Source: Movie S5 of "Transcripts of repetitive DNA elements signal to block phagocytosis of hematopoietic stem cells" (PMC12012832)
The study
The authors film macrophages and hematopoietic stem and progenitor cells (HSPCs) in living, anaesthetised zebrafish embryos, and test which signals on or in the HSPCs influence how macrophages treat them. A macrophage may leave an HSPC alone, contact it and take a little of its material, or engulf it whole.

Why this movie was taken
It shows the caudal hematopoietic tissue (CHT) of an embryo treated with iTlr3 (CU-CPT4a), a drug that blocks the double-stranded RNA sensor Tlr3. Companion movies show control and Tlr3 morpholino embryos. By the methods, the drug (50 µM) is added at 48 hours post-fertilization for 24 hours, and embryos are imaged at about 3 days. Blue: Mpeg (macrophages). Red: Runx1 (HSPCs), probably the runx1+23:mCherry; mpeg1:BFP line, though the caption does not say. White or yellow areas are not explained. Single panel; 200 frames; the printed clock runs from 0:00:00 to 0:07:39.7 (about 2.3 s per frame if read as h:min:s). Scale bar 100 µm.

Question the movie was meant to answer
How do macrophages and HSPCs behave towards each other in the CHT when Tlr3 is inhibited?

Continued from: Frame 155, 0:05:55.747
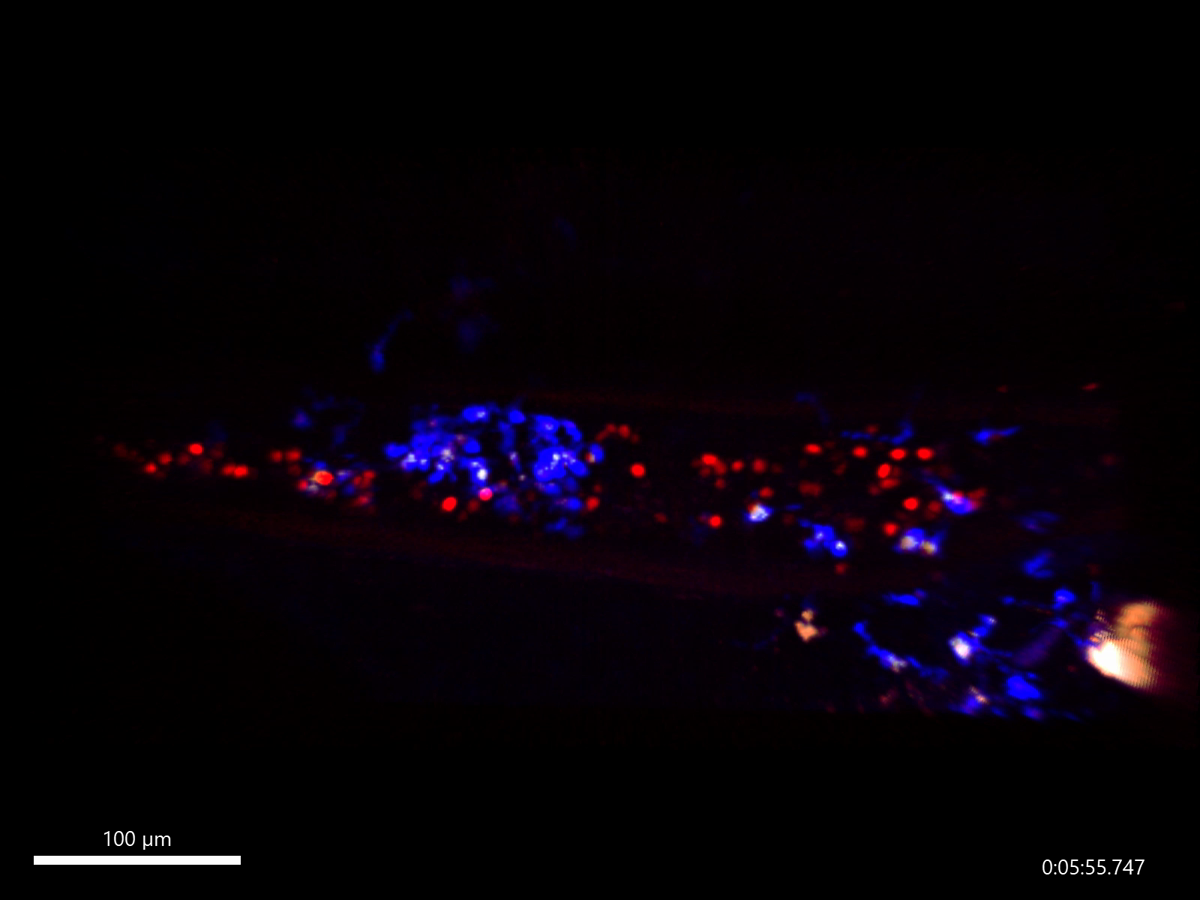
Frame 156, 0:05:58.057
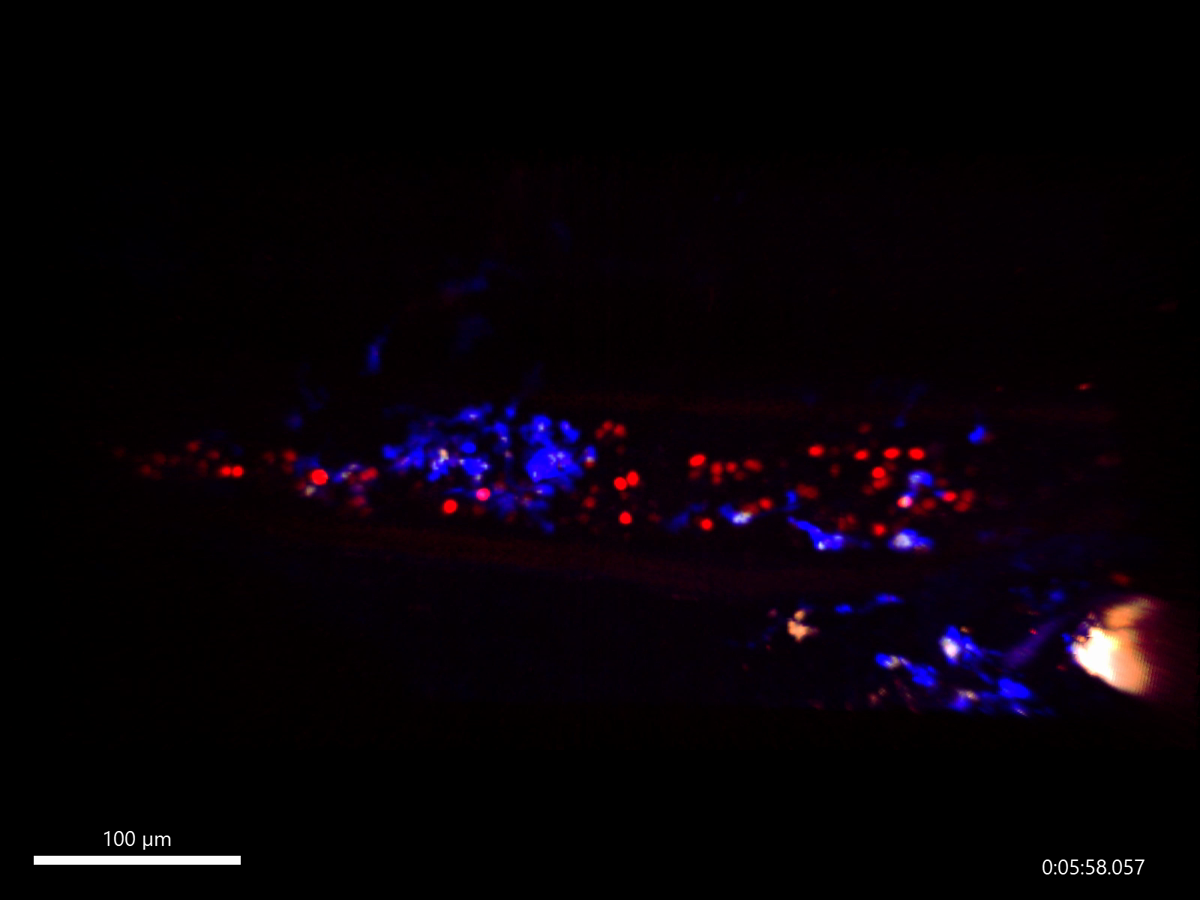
A macrophage has apparently moved from one HSPC to its neighbour. The tailed macrophage now lies about 15 µm away, and where it overlapped its Runx1 body a bright, round Runx1 cell remains, touched at most by a thin process. That fits contact, or overlap in depth, better than engulfment, if the cell is the same one. The upper HSPC of the neighbouring pair, plain before, now carries mixed, pale signal and is joined to this macrophage by a short Mpeg process. It is probably being held or partly wrapped, though a pale-loaded macrophage part lying over it would look similar.

Below the mid-niche crowd, the Runx1 body keeps its even blend with Mpeg for a second time point and is still round. The drawn-in macrophages have stretched into a tailed form, and outside the niche the broken arm has contracted. Beside mid-niche, the single Runx1 cell is now an adjacent pair with another Runx1 cell nearby. Division is possible, but arrival explains both. A round Runx1 cell shows an HSPC is present, not that it survived contact unharmed, and controls are needed to judge any drug effect.

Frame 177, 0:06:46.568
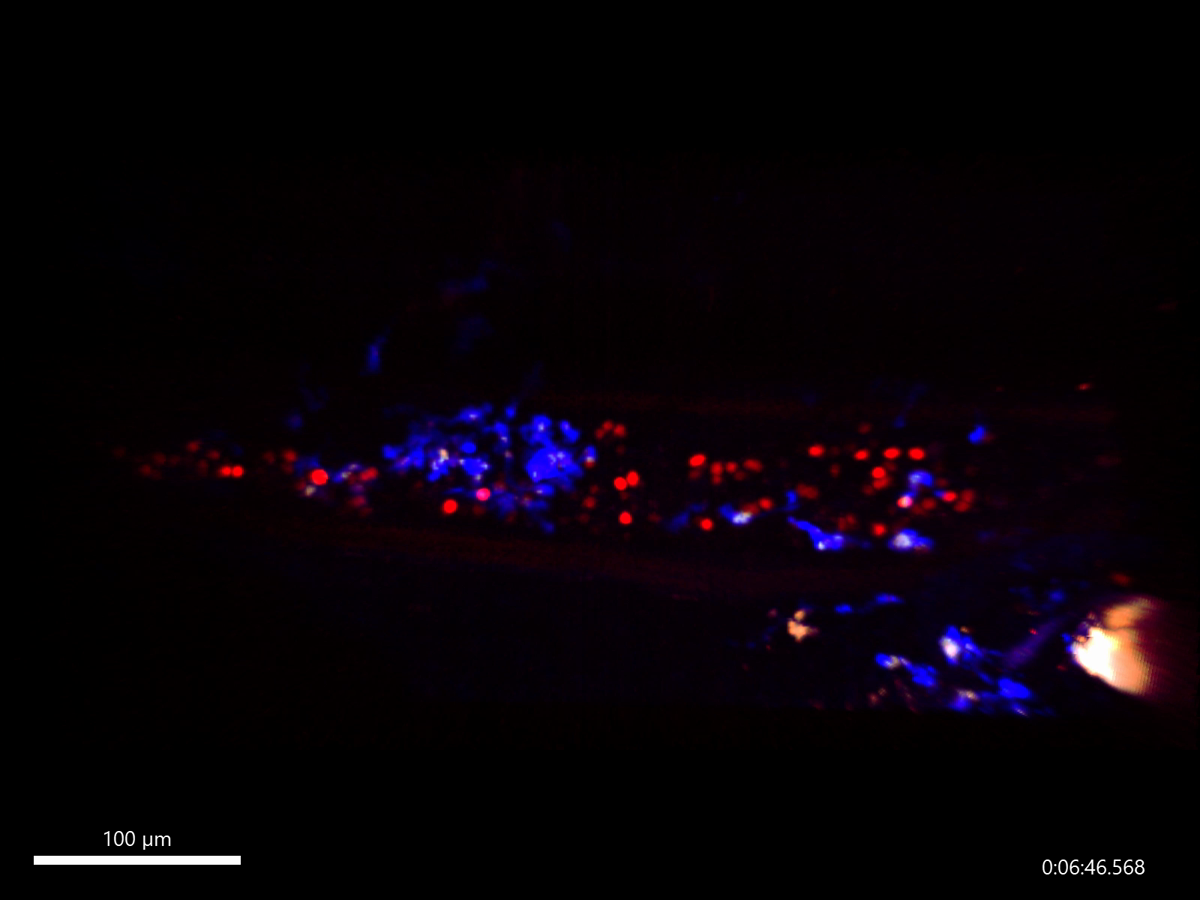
Neither macrophages nor HSPCs change over this interval. The mixed-signal HSPC stays joined to its macrophage by the short Mpeg process, the bright Runx1 cell the tailed macrophage had overlapped stays round, and the adjacent Runx1 pair beside mid-niche neither separates nor gains a cell. This eighth hold of about 49 s is one repeated image. It therefore cannot show whether the macrophage is wrapping, nibbling or merely touching that HSPC, nor whether the pair are daughters of a recent division, which would probably move apart or stay paired over later time points.

The cells were unseen between images, and mCherry-type reporters can outlast early damage, so even a bright round cell is weak evidence of health. The effect of Tlr3 inhibition stays open.

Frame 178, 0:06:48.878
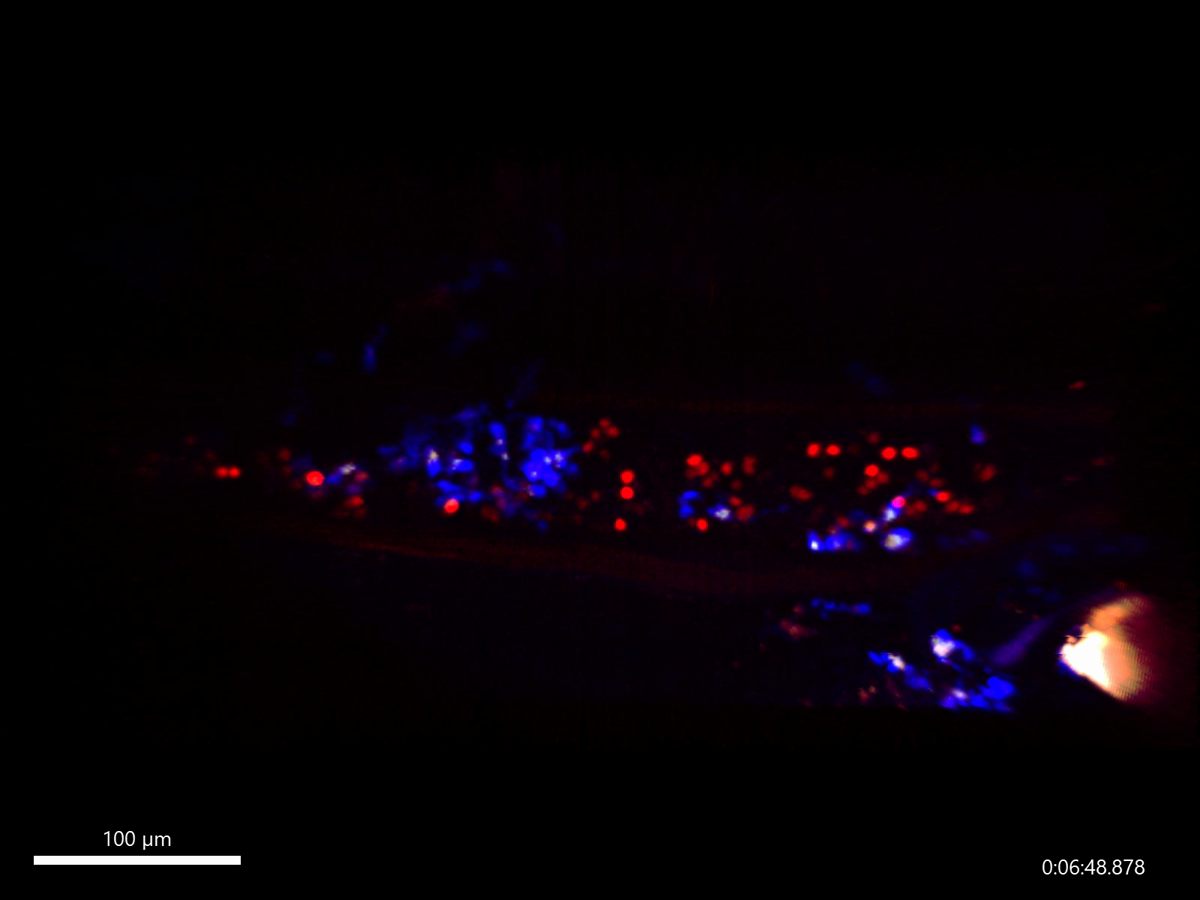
A macrophage now spans the two HSPCs it was associated with, and both show signs of close engagement. The macrophage that held the upper HSPC from above has apparently crawled past it, or been replaced by another. Mpeg signal with a pale patch now runs between the two, toward the lower Runx1 cell. The upper HSPC has changed from pale to an even blend of Runx1 and Mpeg, as an enclosing or overlying macrophage would give. The lower one, plain at the last time point, has turned pale, from renewed contact or a third signal. Nibbling, wrapping or overlap in depth all fit; the pigment-like patch has dimmed sharply, so a depth shift is possible.

The rounder macrophage keeps its pale patch, now rimmed by Mpeg, supporting internal material. Below the mid-niche crowd, the Runx1 body that was engaged for five successive images has vanished, while a Runx1 cell about 18 µm away keeps its full brightness. A purely general focus loss is therefore unlikely; uptake and digestion, departure, or a local depth change remain. The nearby pair has rotated and parted slightly, compatible with daughters or mere neighbours. Completed engulfment under Tlr3 inhibition remains unproven.

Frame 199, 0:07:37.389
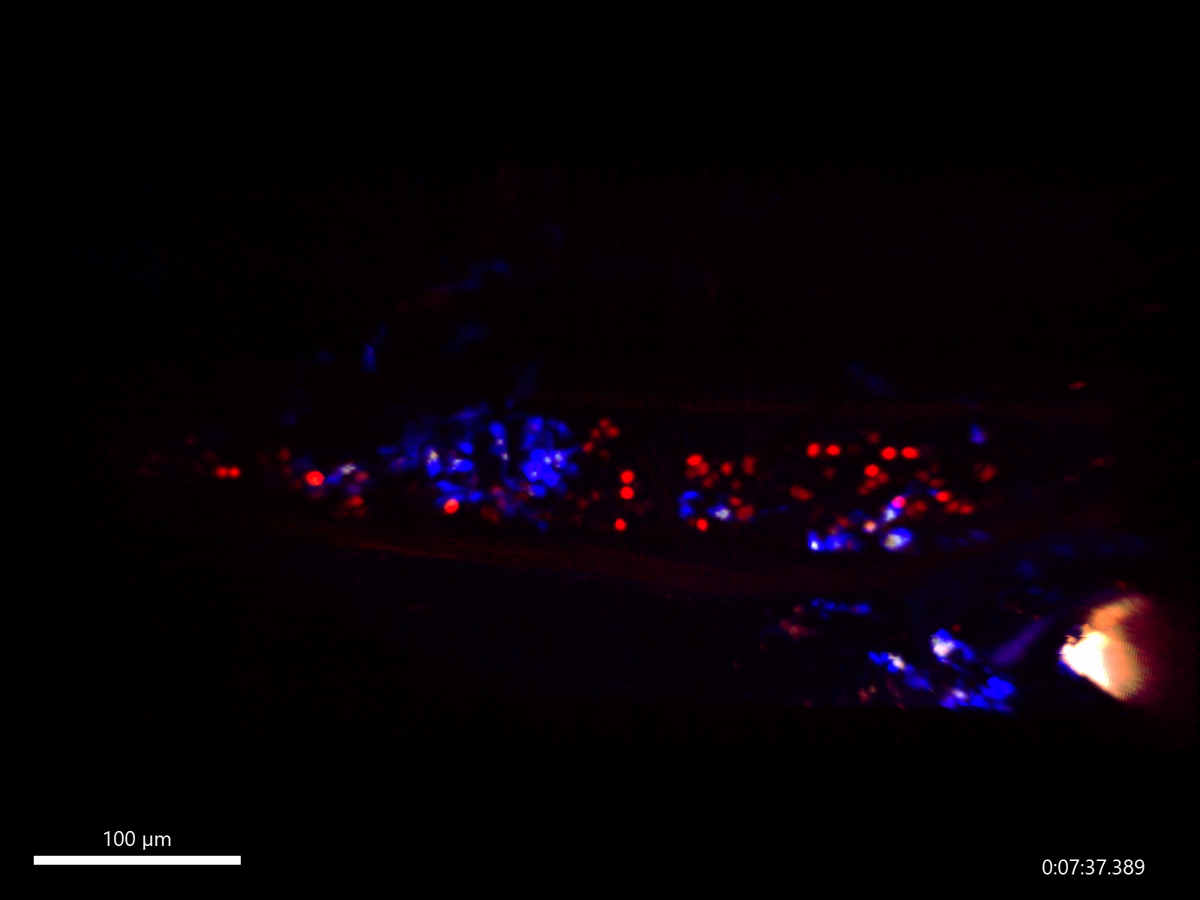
Neither macrophages nor HSPCs change over this interval. The macrophage spanning the two HSPCs keeps its position, with the upper cell still evenly mixed for Runx1 and Mpeg and the lower one still pale. The rounder macrophage keeps its Mpeg-rimmed patch, and the rotated Runx1 pair beside mid-niche is as it was. This ninth hold of about 49 s is one repeated image, so it cannot show whether the upper HSPC is being wrapped, nibbled or merely overlain. Only a later time point could: an engulfed cell should travel with its macrophage and probably lose its round outline as it is digested, while a contacted cell should be left behind.

The same limit applies to the vanished Runx1 body below the mid-niche crowd, whose fate was not recorded. How Tlr3 inhibition affects these encounters remains open.

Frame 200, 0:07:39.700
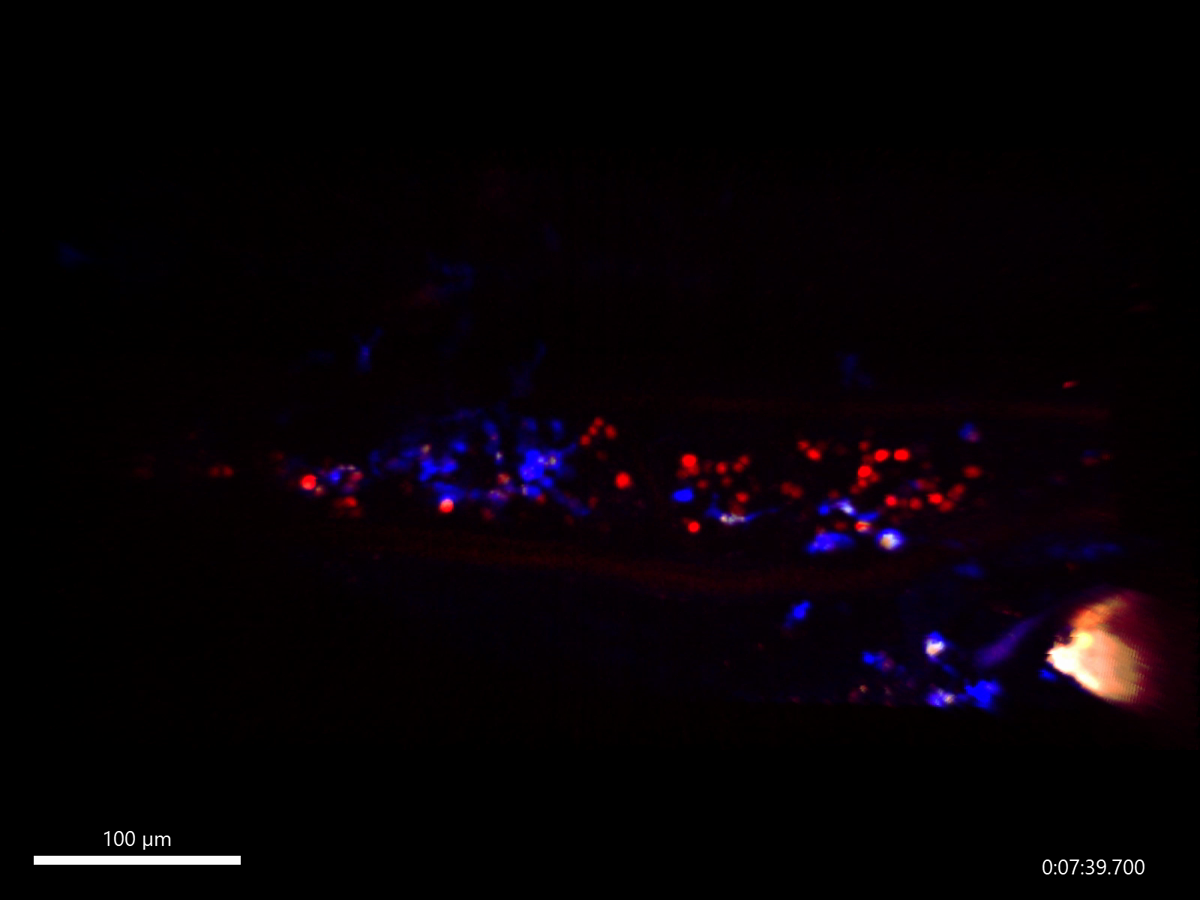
A macrophage has probably moved off the upper HSPC without engulfing it. A plain, round Runx1 cell remains where the evenly mixed one was, and the nearest pale patch within a macrophage now lies about 20 µm away. That meets my test for contact, or overlap in depth, over uptake, if both cells are the same ones. The lower HSPC stays in place with a pale band across it and Mpeg signal above, so nibbling is possible but unproven. The rounder macrophage now rings its pale patch, the best case for internal material, of unknown origin.

Beside mid-niche, the Runx1 pair I considered possible daughters has become one cell, and the cell below is gone. With no Mpeg at either spot, departure or depth shift is likelier than uptake, although Mpeg signal is weaker across the niche than at the start and a faint macrophage could be missed. The engaged Runx1 body below the mid-niche crowd has not reappeared.

Under Tlr3 inhibition, macrophages repeatedly engage HSPCs, many of which seem to remain intact. No complete engulfment is demonstrated, and only the companion movies and counts can show whether the drug changes outcomes.

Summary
In the CHT, HSPCs lodge in a vascular niche while macrophages patrol and inspect them. At 0:00:00, about fifty round Runx1 cells occupied the band and Mpeg macrophages crowded its middle. Macrophages then reshaped and relocated repeatedly, while most HSPCs held their places apart from a shared tissue drift. All change came in ten abrupt steps, the first at 0:00:02 and then about every 51 s, so the movie holds eleven distinct images. The first step changed the scene as much as the others, so the clock does not give their true spacing.

In the HSPC-rich stretch nearest the branched macrophages, one macrophage lay against a Runx1 cell at 0:01:44, 0:03:26 and 0:04:16, with contact unclear at 0:02:35, and overlapped it at 0:05:07. It lay apart from a round Runx1 cell at 0:05:58. A neighbouring HSPC carried mixed signal at 0:05:58 and 0:06:49, but a plain round cell lay there at 0:07:39. Below the mid-niche crowd, a Runx1 body was overlapped by Mpeg signal in five successive images (0:02:35–0:05:58) and gone by 0:06:49. At the end away from the branched macrophages, HSPCs and macrophages faded together by 0:07:39, while a bright patch grew into view outside the opposite end. This fits tilting or drift in depth better than clearance.

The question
The movie answers partly. With Tlr3 inhibited, macrophages repeatedly contact or overlap HSPCs, and several encounters appear to end with a round Runx1 cell still present (0:05:07 to 0:05:58; 0:06:49 to 0:07:39). In the HSPC-rich stretch that stayed in view, 20–25 Runx1 cells were visible in every image, so there was no net loss, although replacement could hide losses. The strongest candidate for uptake is the mid-niche body: it vanished while a cell about 18 µm away stayed fully bright. Departure or a local depth change would look the same, and no image series shows an HSPC enclosed, carried away and digested. Overlap in depth and unseen intervals weaken each case, and engulfment could have occurred between images or before filming. The control and Tlr3 morpholino movies also hold only eleven images each and show Mpeg–Runx1 overlap; the control fades out of view by the seventh. One embryo per condition cannot show whether Tlr3 inhibition shifts macrophages toward engulfment; counts from many embryos are needed.

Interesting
1. Macrophages stay concentrated in mid-niche, between HSPC-rich stretches (0:00:00–0:07:39). Few bright Runx1 cells lie in the crowd even in the Runx1 signal alone, and none emerge as Mpeg dims, so glare is not hiding them. Macrophages may clear HSPCs there or occupy a separate subniche. The pattern is fairly certain, the cause is not. Three-dimensional maps in controls and after macrophage ablation would test this.

2. Mpeg-bright area fell by about 60% in the HSPC-rich stretch while Runx1 signal barely changed. Macrophages may have left or moved out of depth, or Mpeg may have bleached, although macrophages outside the niche stayed bright until late. The fall is certain, its cause unknown. Deeper stacks and a bleaching control would tell.

3. The rounder macrophage keeps a pale patch throughout, ringed by Mpeg at 0:07:39, and moves little relative to nearby tissue. It could be a digesting resident phagocyte. The patch carries a third signal absent from plain HSPCs, so internal material is likely but its origin unknown. Unlabelled siblings, spectral imaging and lysosomal dyes would separate autofluorescence from HSPC cargo.

